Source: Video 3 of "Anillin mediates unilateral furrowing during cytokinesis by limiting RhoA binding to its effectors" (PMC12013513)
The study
The authors deplete or replace the scaffold protein anillin (ANI-1) in one-cell C. elegans embryos and measure RhoA (RHO-1) and other contractile ring proteins during the first division.

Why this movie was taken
To look at RHO-1 itself on the membrane when ANI-1, the formin CYK-1 (which polymerises F-actin), or both are depleted by RNAi. The only signal, in grey, is IT-RHO-1: RHO-1 with superfolder GFP inserted in an external loop, in embryos from heterozygous mothers. It reports the tagged protein, not specifically its active form. Four embryos are shown, labelled in the first frame: top left control; top right ani-1(RNAi); bottom left cyk-1(RNAi); bottom right cyk-1(RNAi) ani-1(RNAi). Each is a spinning disk confocal view of the cell cortex, one image every 2.5 s. The printed clock gives seconds after nuclear envelope breakdown, from 105 to 250 s; 105 s is around anaphase onset. No scale bar is visible and the embryo poles are not labelled.

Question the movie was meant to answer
How is IT-RHO-1 distributed over the cortex during division, and do its amount or pattern differ between the four conditions?

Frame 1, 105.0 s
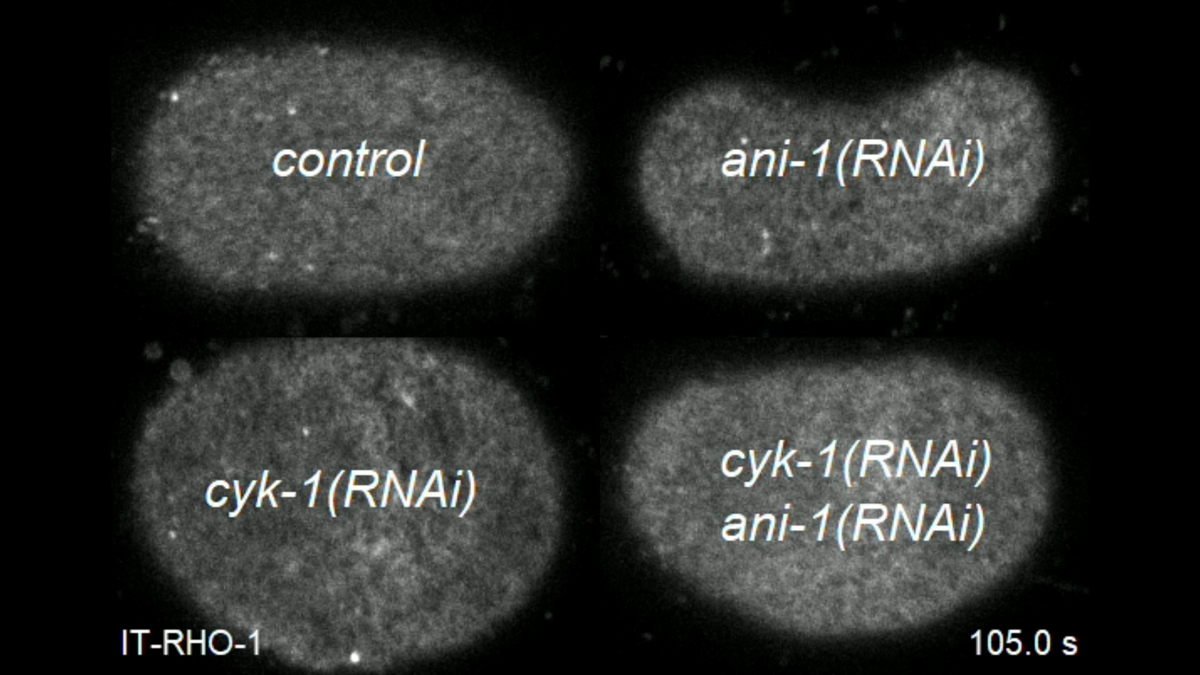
These one-cell embryos are about to divide, and the movie follows RHO-1, the membrane-anchored GTPase that directs contractile ring assembly. From other work, the exchange factor ECT-2, stimulated at anaphase by centralspindlin and its partners on the spindle midzone, loads RHO-1 with GTP at the equator. Active RHO-1 then switches on CYK-1 to build actin filaments and Rho kinase to activate myosin II, and it binds ANI-1, which links RHO-1, actin, myosin and septins at the membrane. The experiment asks whether ANI-1, CYK-1 or both feed back on how much RHO-1 the cortex holds and where.

Around anaphase onset, the control has no equatorial zone yet: IT-RHO-1 is spread finely and almost evenly from pole to pole, with a few bright puncta, possibly vesicles or small membrane folds. The tag reports inactive RHO-1 too, so this even pool need not mean widespread signalling. The ani-1(RNAi) cortex is nearly even, slightly brighter over one half; it is indented on one side without matching RHO-1 enrichment, so I would not call that a furrow. Both embryos lacking CYK-1 already differ. The cyk-1(RNAi) cortex has brighter clusters across its middle, perhaps early equatorial accumulation or wrinkled membrane, and the double-depleted cortex holds a diffuse mid-cell patch, about 1.2–1.3 times its flanks.

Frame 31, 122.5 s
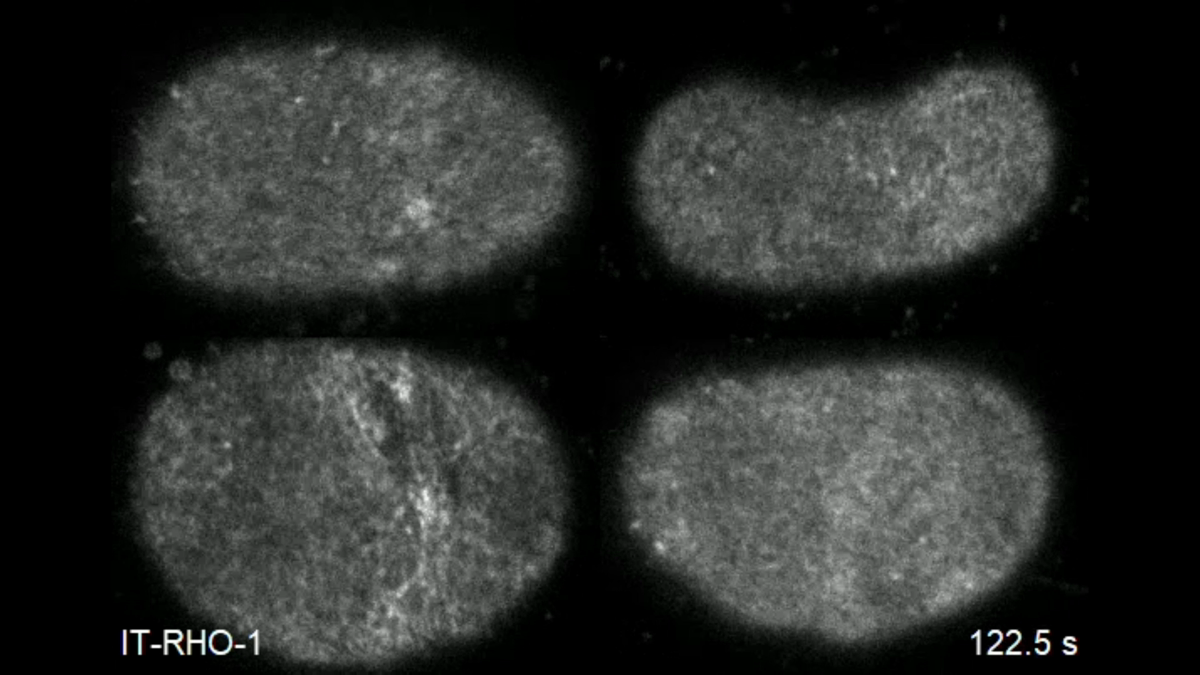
RHO-1 is beginning to concentrate at the equator, most strongly where CYK-1 is missing and ANI-1 remains. In the cyk-1(RNAi) embryo, the clusters seen earlier brighten by about 112 s and persist, then extend into a ragged, partly linear band across the cell. This favours early equatorial accumulation, although dark gaps beside the streaks suggest that folded membrane adds to the signal. The control shows only a small patch near the prospective furrow, appearing around 115 s.

The ani-1(RNAi) cortex gains a broad, shallow brightening over one half. In the double-depleted embryo, the early patch breaks into diffuse spots that shift around mid-cell and largely fade by 117.5 s, before a faint patch returns. RHO-1 can therefore still gather there, but without lasting clusters. Probably ANI-1 holds GTP-bound RHO-1 at the membrane, while CYK-1-made actin normally restrains it, perhaps by recruiting RhoGAPs: in frog and starfish cortices RGA-3/4 follows Rho waves in an F-actin-dependent manner [PMC9206115]. These are single embryos, possibly differing in timing.

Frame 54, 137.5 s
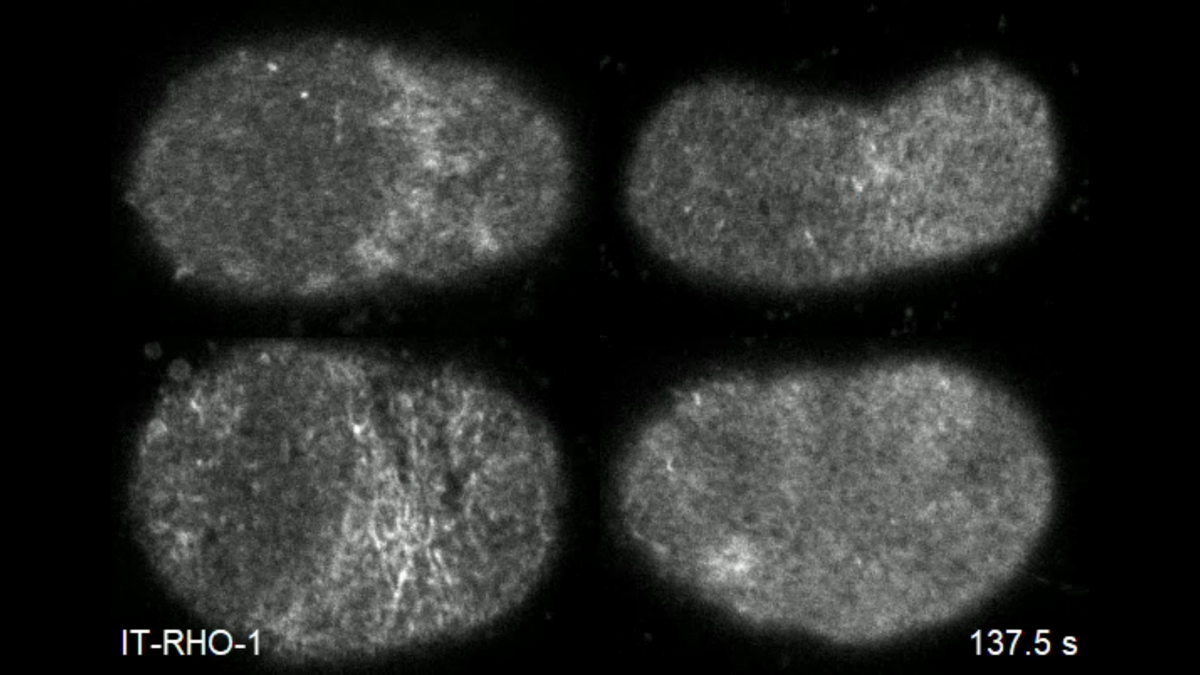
RHO-1 zones now form in the control and ani-1(RNAi) embryos, while the double-depleted cortex produces only short-lived pulses. The control's small patch has become a broad, uneven equatorial band by about 130 s and strengthens through 137.5 s, as expected if midzone-stimulated ECT-2 is loading RHO-1 there. One half of the cell stays dimmer, the other carries extra patches, and furrowing is not yet evident. The ani-1(RNAi) bias has grown into a clear half-cell zone, about one and a half times brighter than the other half, so RHO-1 accumulates without ANI-1, but smoothly and over a wider area.

Without CYK-1, RHO-1 reorganises into a persistent mesh of strands, many running along the equator. ANI-1 may gather RHO-1 with septins and myosin into these strands, though folded membrane still contributes.

In the double depletion, a diffuse mid-cell patch brightens until 130 s and is nearly gone by 135 s, while another condenses nearer one pole. Activation and removal therefore still operate, so CYK-1-made actin cannot be the only restraint; residual actin or RhoGAPs may contribute. RHO-1 seems to lack stable anchoring rather than input.

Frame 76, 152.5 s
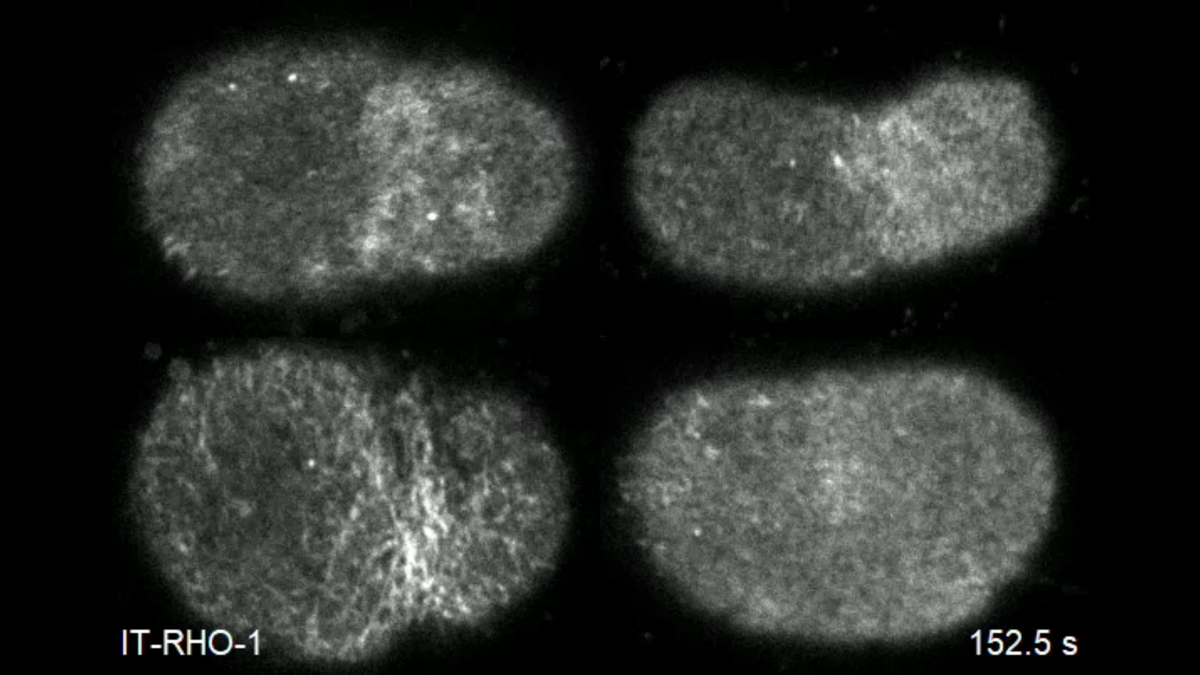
RHO-1 zones sharpen and the cortices begin to reshape. In the control, RHO-1 rises in the brighter half next to the band, leaving a clear edge at the equator and a slight notch there, probably the first furrowing.

The ani-1(RNAi) zone brightens further and gains an edge at the indentation. Its signal is finer and more even than the control's patches, suggesting that ANI-1 is needed less for accumulation than for clustering.

Without CYK-1, strands move in from both halves and converge into a dense equatorial bundle, and the outline narrows there, so myosin probably still contracts, perhaps on residual actin.

In the double depletion, the patch near one pole becomes smaller as it peaks at 137.5–140 s, fades by 142.5 s and is gone by about 147.5 s. Its centre looks slightly dim at 140 s, but nothing spreads outward. This resembles a brief pulse of activation that gathers cortex and is then shut off by delayed inhibition. Later patches wander, then a faint mid-cell patch appears. Input persists, but RHO-1 remains diffuse.

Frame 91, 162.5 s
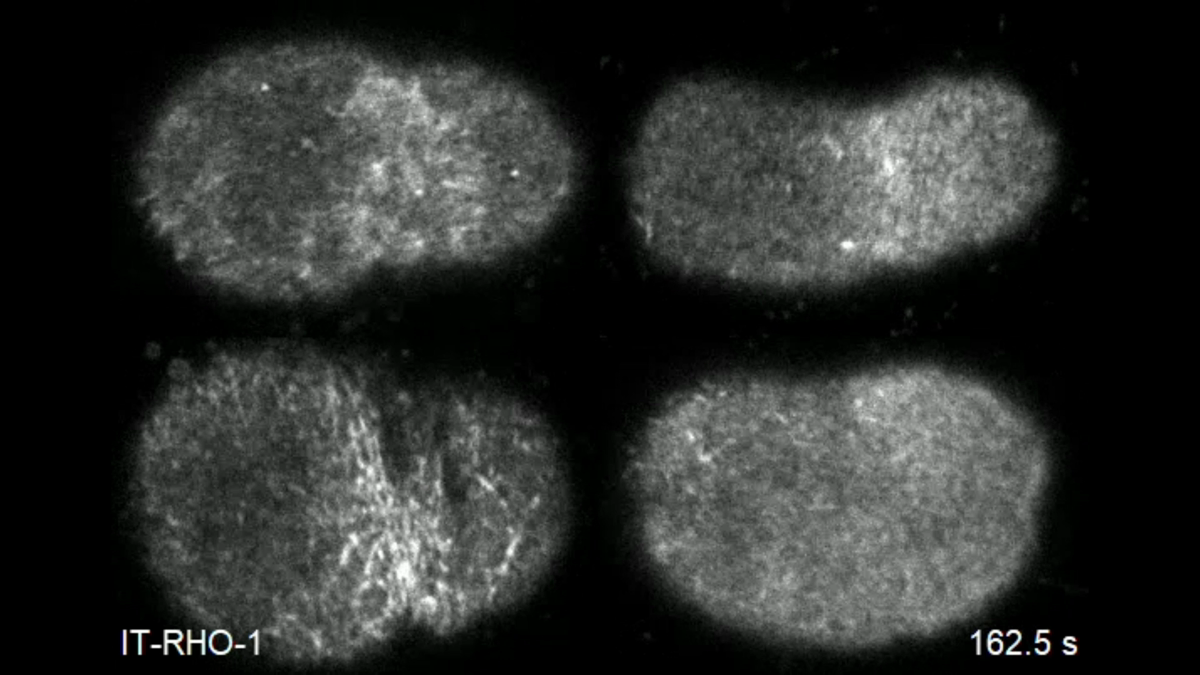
RHO-1 zones are now driving ingression where contraction can focus. In the cyk-1(RNAi) embryo, two clefts deepen into the equator from one side as the membrane folds out of the focal plane, and a notch sharpens opposite. The strands between them pack into a dense knot while one half-cell's interior loses its mesh, suggesting cortical flow sweeps strands toward the equator. Contractility thus survives without most CYK-1, but it is uneven.

The control notch deepens modestly. Its zone persists, but the edge blurs and patches give way to short streaks, some along the long axis, possibly membrane drawn toward the furrow.

The ani-1(RNAi) zone stays smooth and becomes brightest near the equatorial edge, so equatorial positioning of RHO-1 does not strictly require ANI-1.

In the double depletion, the mid-cell band fades by about 157.5 s; from 160 s, RHO-1 brightens broadly beside a shallow new dip, resembling a weak ani-1(RNAi) zone. The strands of the cyk-1(RNAi) embryo remain absent, supporting ANI-1 as their organiser.

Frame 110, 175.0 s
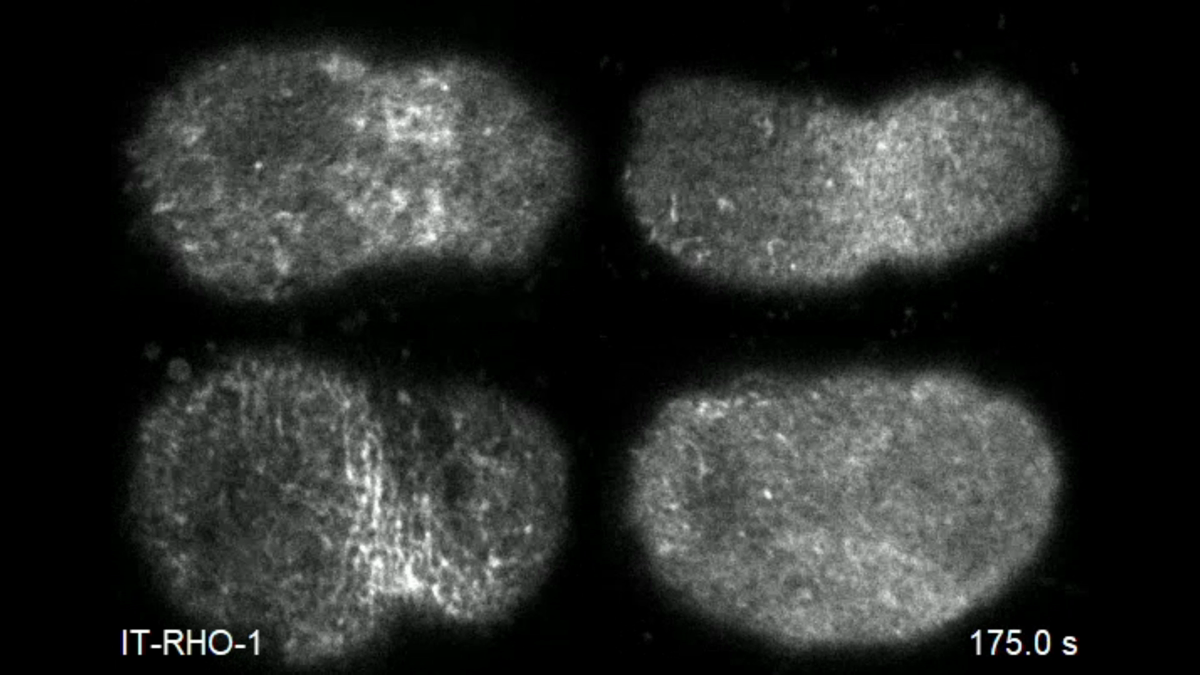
RHO-1 shifts from half-cell enrichment toward the equator, with or without ANI-1. In the control, patches travel out of the brighter half into the equator, covering about a tenth of the embryo's length in 25 s, and from about 167.5 s they condense into a narrower bright band as the outline pinches in on both sides. Cortical flow therefore helps concentrate RHO-1, as expected if that half is posterior: anterior-directed flow begins around furrow onset in this embryo, although rings can assemble when it is much reduced [PMC7546906]. ANI-1 retention and loss of flank activation may add to it.

The ani-1(RNAi) zone also dims toward its pole and brightens at the sharpening notch, while staying smooth, so neither this shift nor contraction depends on clustering. Small curled structures in the dim half may be membrane protrusions or folds.

Without CYK-1, the strands straighten from a tangled knot into parallel lines running around the equator, while those beyond the clefts shorten and fade. Myosin tension probably aligns them; furrow folding also contributes.

In the double depletion, the shallow dip flattens and the brightening beside it fades, replaced by a diffuse patch on the opposite side. Both lie in the same mid-cell belt, so equatorial input is maintained while its local peaks are not.

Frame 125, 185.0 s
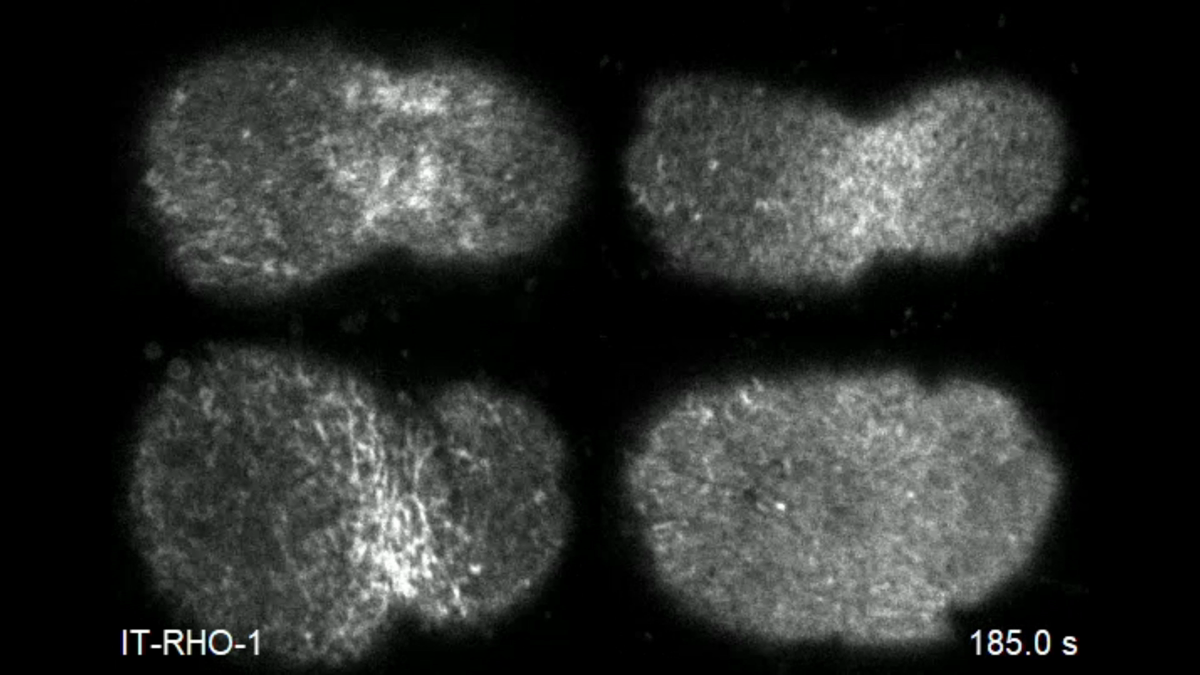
RHO-1 now forms an equatorial belt in all four embryos, though the belts differ in texture. In the ani-1(RNAi) embryo, the half-cell enrichment dims further toward the pole and leaves a smooth band at the deepening notch; flow or loss of flank activation can probably narrow the zone, while ANI-1 gives it its patchy texture. The control keeps its band as both sides pinch further, and its patches draw into oblique streaks, probably as cortex is pulled into the furrow.

Without CYK-1, the parallel strands loosen into a mesh by 180 s, then fan from one knot; the second cleft closes by 185 s and a rounded lobe emerges beyond the remaining one. The waist has narrowed to roughly two thirds of the cell's width. Competing contractions may be resolving into a single furrow.

In the double depletion, the one-sided patch spreads until a faint, smooth belt spans mid-cell by 185 s, about 1.3 times its flanks. A step-like indentation grows beside it from about 180 s and a small notch appears opposite, both slightly toward one pole. Contractility therefore appears close to the enriched cortex even without ANI-1 and most CYK-1, but RHO-1 there stays diffuse.

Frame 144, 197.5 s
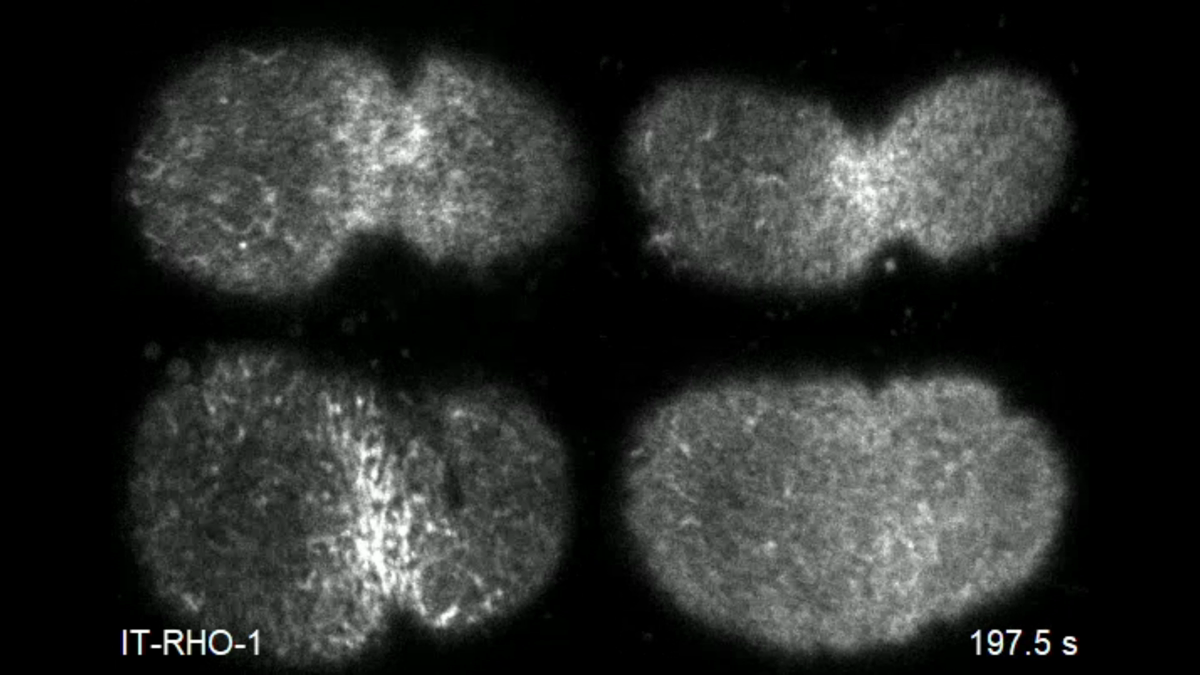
RHO-1 is now concentrating at closing furrows in the control and ani-1(RNAi) embryos. The ani-1(RNAi) furrow pinches from both sides as its smooth band becomes somewhat narrower and brighter at the neck, with some grain. Convergent flow and membrane crowding probably add to local activation, so ANI-1 is not needed to focus RHO-1 here. The control's second notch sharpens around 195 s and the first widens; its streaks blur into a broader, mottled band spanning the furrow.

Without CYK-1, strands stay packed at the equator but break into shorter, bright clusters, while the visible waist stops deepening. RHO-1 accumulation alone therefore does not ensure efficient ingression, probably because actin is too sparse or poorly connected.

In the double depletion, the step-like indentation is gone soon after 187.5 s, so that contraction was transient. The diffuse RHO-1 belt is not: it strengthens to about 1.4–1.5 times its flanks by 190–195 s and still spans the cell at 197.5 s, as shallow indentations reappear on one side. Equatorial input is thus sustained without ANI-1 or normal CYK-1, but it does not yet amplify into a furrow.

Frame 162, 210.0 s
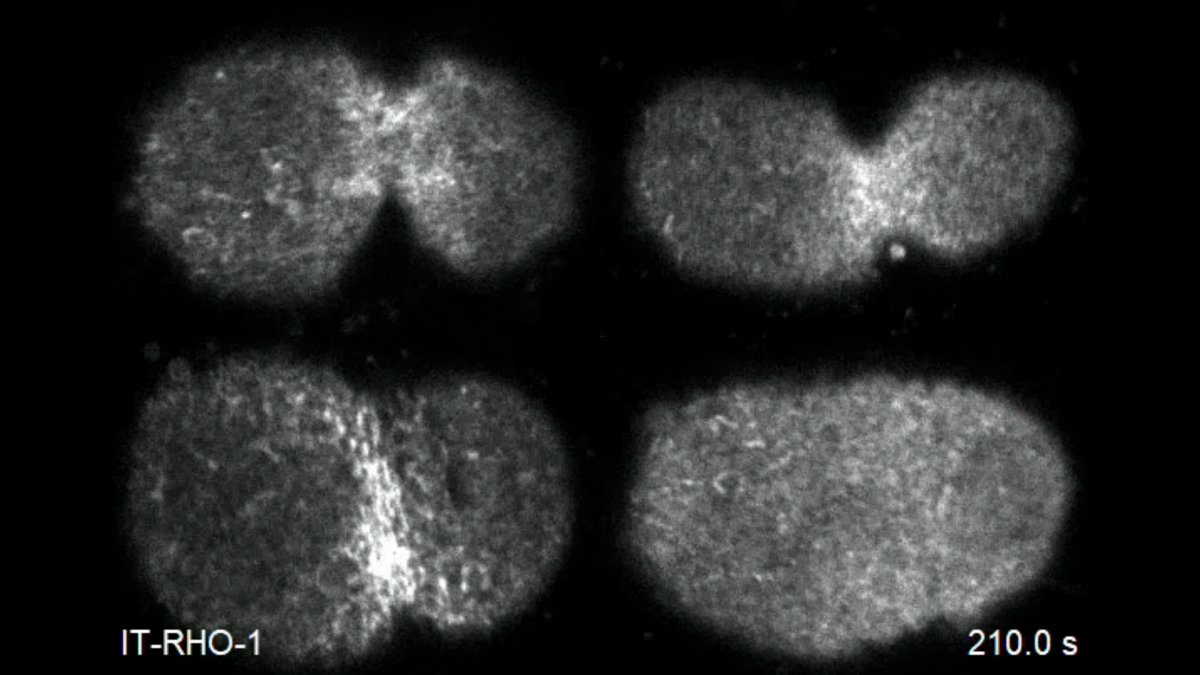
The control furrow is now closing mainly from one side: its blunt notch sharpens into a deep V by about 205 s and keeps advancing, while the opposite notch widens slightly. RHO-1 gathers around the narrowing neck, probably carried in by the constricting ring as well as activated there. One-sided ring closure is common in this embryo [PMC10709429].

The ani-1(RNAi) neck keeps narrowing, but slowly, losing about a tenth of its width while the control loses nearly a quarter. Its RHO-1 band holds its brightness and narrows slightly, so retention at the neck does not require ANI-1; the slower closure may instead reflect weaker coupling of the ring.

Without CYK-1, RHO-1 clusters pack into a slimmer oblique band, densest beside the remaining notch, yet the outline barely ingresses further.

In the double depletion, opposed notches sharpen by 202.5–205 s, one within the diffuse RHO-1 belt and one toward the pole from it, then the cortex springs back almost smooth by 210 s. The belt weakens a little but remains. Contractile force still arises near it, but probably neither sufficient filaments nor ANI-1 anchoring sustain it.

